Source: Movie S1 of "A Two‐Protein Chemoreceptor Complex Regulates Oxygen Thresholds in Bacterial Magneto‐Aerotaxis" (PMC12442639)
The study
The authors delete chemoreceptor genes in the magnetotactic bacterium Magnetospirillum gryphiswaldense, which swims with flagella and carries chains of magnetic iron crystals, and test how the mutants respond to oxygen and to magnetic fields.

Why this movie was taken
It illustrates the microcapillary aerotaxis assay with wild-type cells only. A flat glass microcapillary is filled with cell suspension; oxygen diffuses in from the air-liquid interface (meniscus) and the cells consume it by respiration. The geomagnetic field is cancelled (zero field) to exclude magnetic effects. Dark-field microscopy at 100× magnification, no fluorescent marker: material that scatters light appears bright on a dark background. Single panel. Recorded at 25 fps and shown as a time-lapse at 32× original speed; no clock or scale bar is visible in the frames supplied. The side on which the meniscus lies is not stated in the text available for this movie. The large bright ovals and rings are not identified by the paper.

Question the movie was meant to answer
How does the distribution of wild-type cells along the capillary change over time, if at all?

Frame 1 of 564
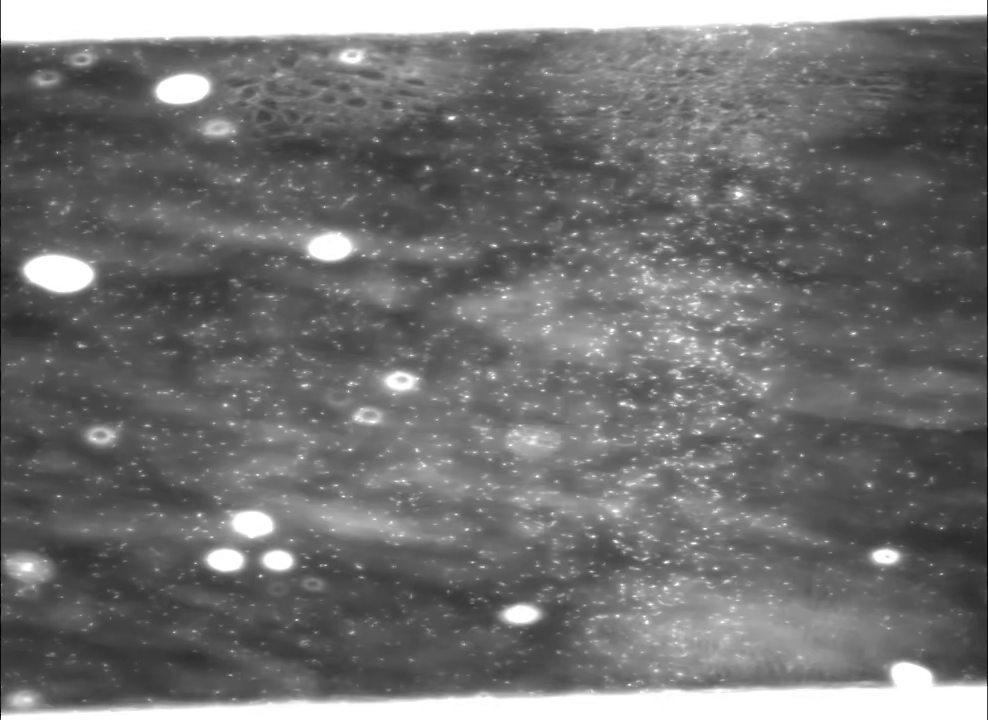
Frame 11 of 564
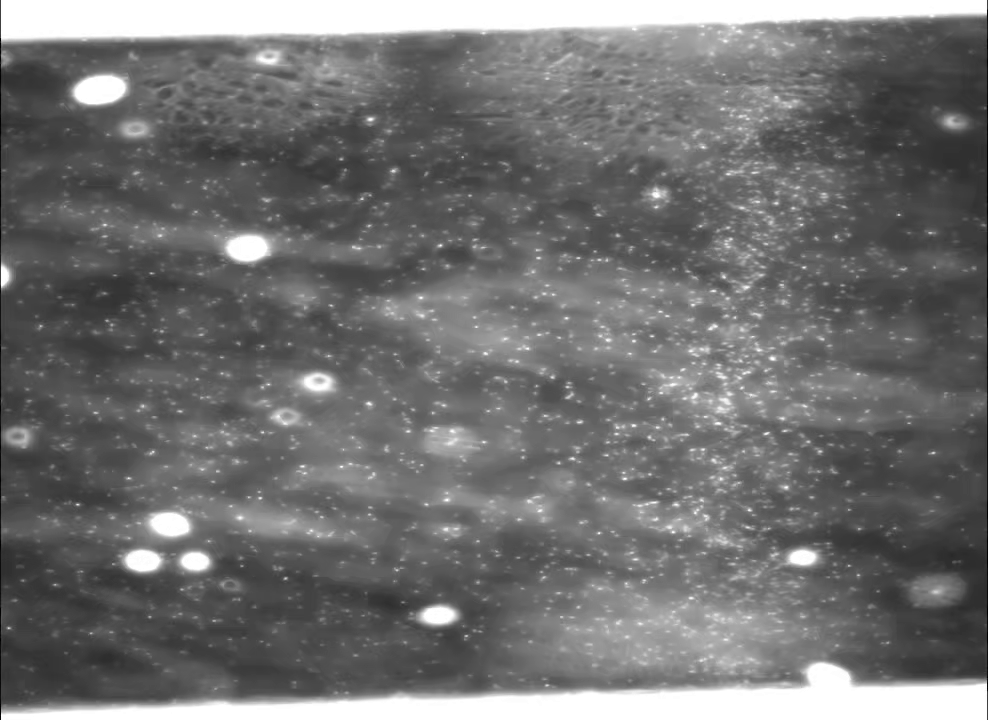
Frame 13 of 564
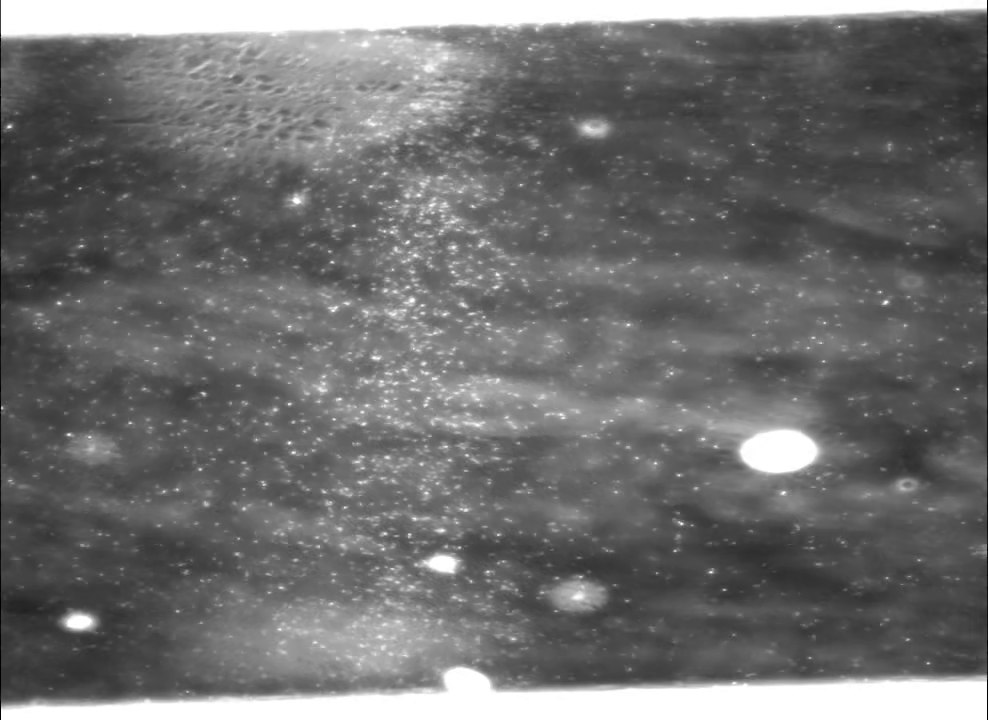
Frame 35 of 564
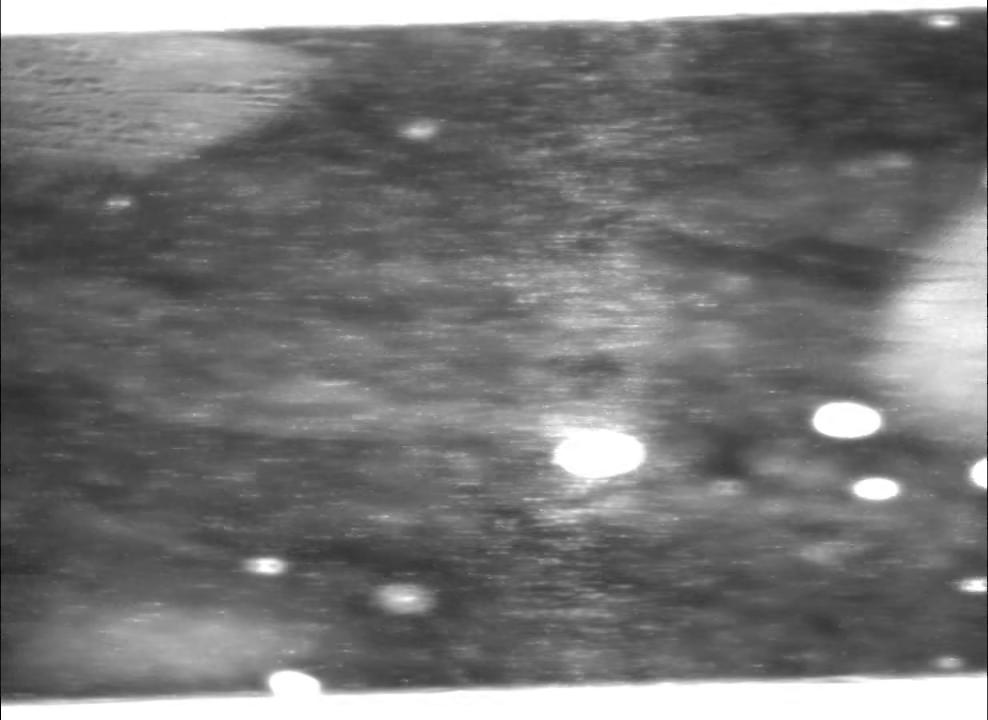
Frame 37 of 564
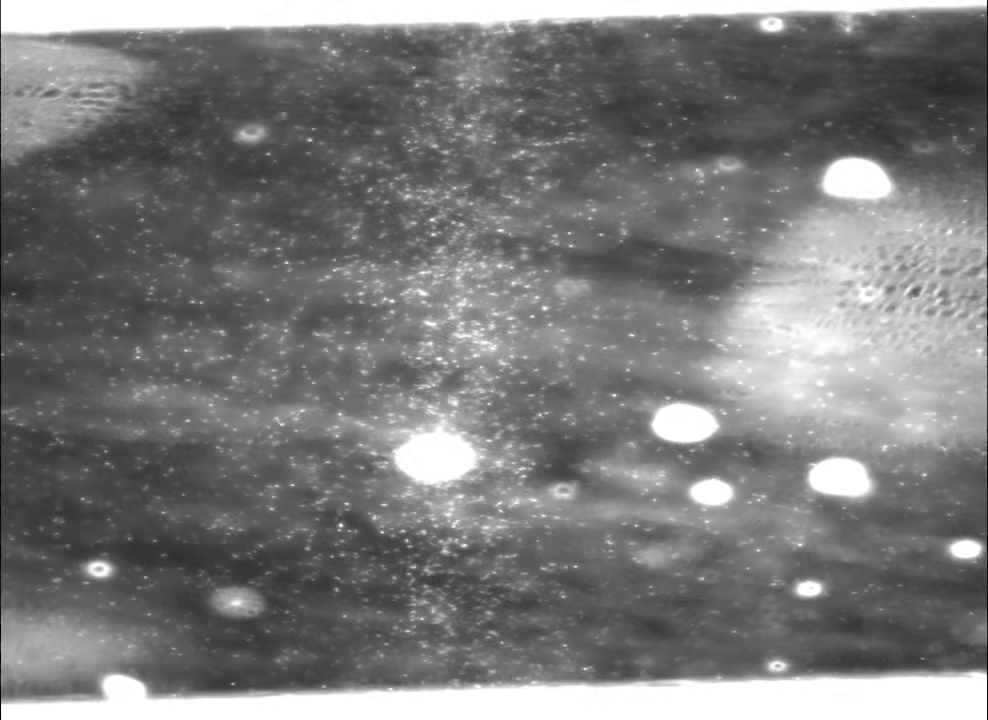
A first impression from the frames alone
The early population advances at close to single-cell swimming speed, and the band tightens only as it slows. Seen in frames: for about the first 75 s the zone moves at a nearly steady pace, a little over one capillary width per minute. During this time it is loose, with a steep front and a long tail. As the pace falls (frames 61 to 113) the tail joins and the strip narrows. Inference: if the tube is about 1 mm wide, this is near the mean swimming speed reported for the species (PMC4077765). Drift from biased reversals is normally only a fraction of swimming speed. One reading is that the preferred oxygen level at first retreats about as fast as cells can follow. The band would then be speed-limited and shed laggards, and it would condense only once the level slows. Bulk flow adding to the motion is the main alternative, but flow alone would not readily narrow the band.

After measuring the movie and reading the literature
Early bacterial band advances near swimming speed
In one recording of one tube, the loose early band of oxygen-seeking bacteria moves along at about 20 micrometres per second, close to the published speed of a single cell, for about 73 seconds, and becomes narrower as it slows; why it does so was not tested.

What could not be tested comes first. The cause needs single-cell tracks, oxygen measurements, slow or non-motile cells, and a repeat. The movie has one frame per 1.28 s and one tube, and the only other movie starts at 180 min. The explanation is therefore open.

Magnetospirillum gryphiswaldense seeks a few micromolar oxygen and gathers in a band some millimetres from the air. In this recording (1 of 1), after removal of stage moves, the early band advances at about 20 um/s for 73 s, slows to 8 um/s by frame 113 and to 2.4 by frame 170. The scale rests on the 1 mm tube named in the Methods and the clock on the stated 32x. The paper's tracking gives 18.6 and 25.1 um/s for wild-type cells on the two sides of a mature band, so the ratio is roughly 0.7-1.2. The width falls from about 300 to 150 um, mainly at the rear.

Whether speed causes the width is unclear. Rear width follows speed and is flat during the plateau, but total width already falls there, and the saturated core widens again late, as the band stops. The number of spots in the band does not clearly rise, so the idea that the tail joins is not shown.

Bulk flow as the main cause is unlikely: outside the band, displacements centre on zero, where a 10% drifting minority added by hand gives a visible forward excess. One epoch, frames 37-46, has a forward excess of about two standard errors, so a small drifting or forward-swimming minority is not excluded.

A simple model with assumed rules shows what a speed limit would require. Cells swimming along the tube at 22 um/s can just follow a level moving at 20, with more cells behind than ahead, as seen. Cells with random directions follow 10 but not 15, and the along-tube model gives a tail only half as long as observed. A passing accumulation wave, where cells gather and are left behind, fits at least as well: at 5 of 5 places density was higher after passage.

The paper partly shows this: Fig. S12 plots slowing and sharpening from 10 min on, at about 2 um/s or less. Figs. S13 and S14 were read only as captions. The nearest study, PMC4077765, already links swimming speed to the approach of the band in a model; theory sets the limit on following changing gradients (PMC12423644). New here is only the measured early plateau and rear width in one tube: a lead, not a mechanism.

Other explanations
1. Accumulation wave, about 40%: cells gather as the preferred oxygen level passes and are left behind; the pace is set by oxygen and only happens to match swimming speed. For: denser after passage at 5 of 5 places, no detected net gain. Against: uniform depletion should slow continuously, not hold a plateau (inference; the oxygen simulation in a check was too coarse to test it). The movie cannot separate this from the best explanation.
2. Bulk flow, about 8%: for full transport at the band's speed, spots outside the band should shift about 17 px per frame. Instead the excess behind the band is at zero displacement in all early epochs. Forward minus backward is 0.001 (frames 1-10), 0.005+-0.022 (14-32), 0.039+-0.018 (37-46), 0.018+-0.019 (50-57). Artificial drift of 10% of spots gives 0.057, of 20% 0.151, of 5% 0.022. So frames 37-46 do show a forward excess of about 2 SE, which would fit a minority of drifting or forward-swimming cells. Ahead of the band the excess is backward (50-57: 0.041 vs 0.153), opposite to flow. The zero peak decays over 8 frames (0.195 to 0.037 behind; 0.228 to 0.078 ahead), so most are not permanently stuck, but wall-attached cells may contribute. No beads.
3. Tightening from ageing or a steepening gradient rather than speed, about 40%, can coexist. For: FWHM falls during the plateau (p 0.006); Fig. S12A bands sharpen for an hour or more. Against: rear width is flat in the plateau.
4. Illumination response, about 8%: blue light shifts bands toward the meniscus by over 100 um in seconds (PMC13154873). The shift here is about 2.3 mm in 216 s; lamp history unknown.
5. Wrong playback factor or scale would rescale all speeds.

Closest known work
Nearest: PMC4077765 (opened, passages): same species and assay type; swimming 22.3 oxic and 15.7 um/s anoxic; along-axis means 14.7 and 10.8; a model in which a band forms within 5 min, moves to the open end over 60-80 min, slower when swimming is slower; measurements every 30 min. What is left as new is only a description: the early plateau near swimming speed and the fall of rear width with speed, in one capillary.
PMC12442639 (source, opened): slowing and sharpening from 10 min on, no comparison with swimming speed found.
PMC13154873 (opened, passages): faster oxygen depletion may speed band migration; blue-light shift.
PMC6525433 (opened, passages): Azospirillum band model, stable within minutes; other parameters give a moving band.
PMC12423644 (opened, passages): theory that drift fails when change in time exceeds speed times gradient, the limit invoked here; not an aerotactic band.
PMC8378850 (abstract only): Dictyostelium ring at constant speed in self-made hypoxia.

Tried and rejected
Chained registration without zeroing small shifts (-90 px accumulated). Displacement statistics inside the band: the control fails there (negative values), so no claim on in-band drift. Full oxygen simulation: 60 s windows and a jumping peak finder, no plateau test. Larger prescribed-level simulation gave no output, rerun smaller. Counting cells that join during tightening: limited by overlap. Late widths by saturation: brightness-dependent, reported but not used for the speed relation.

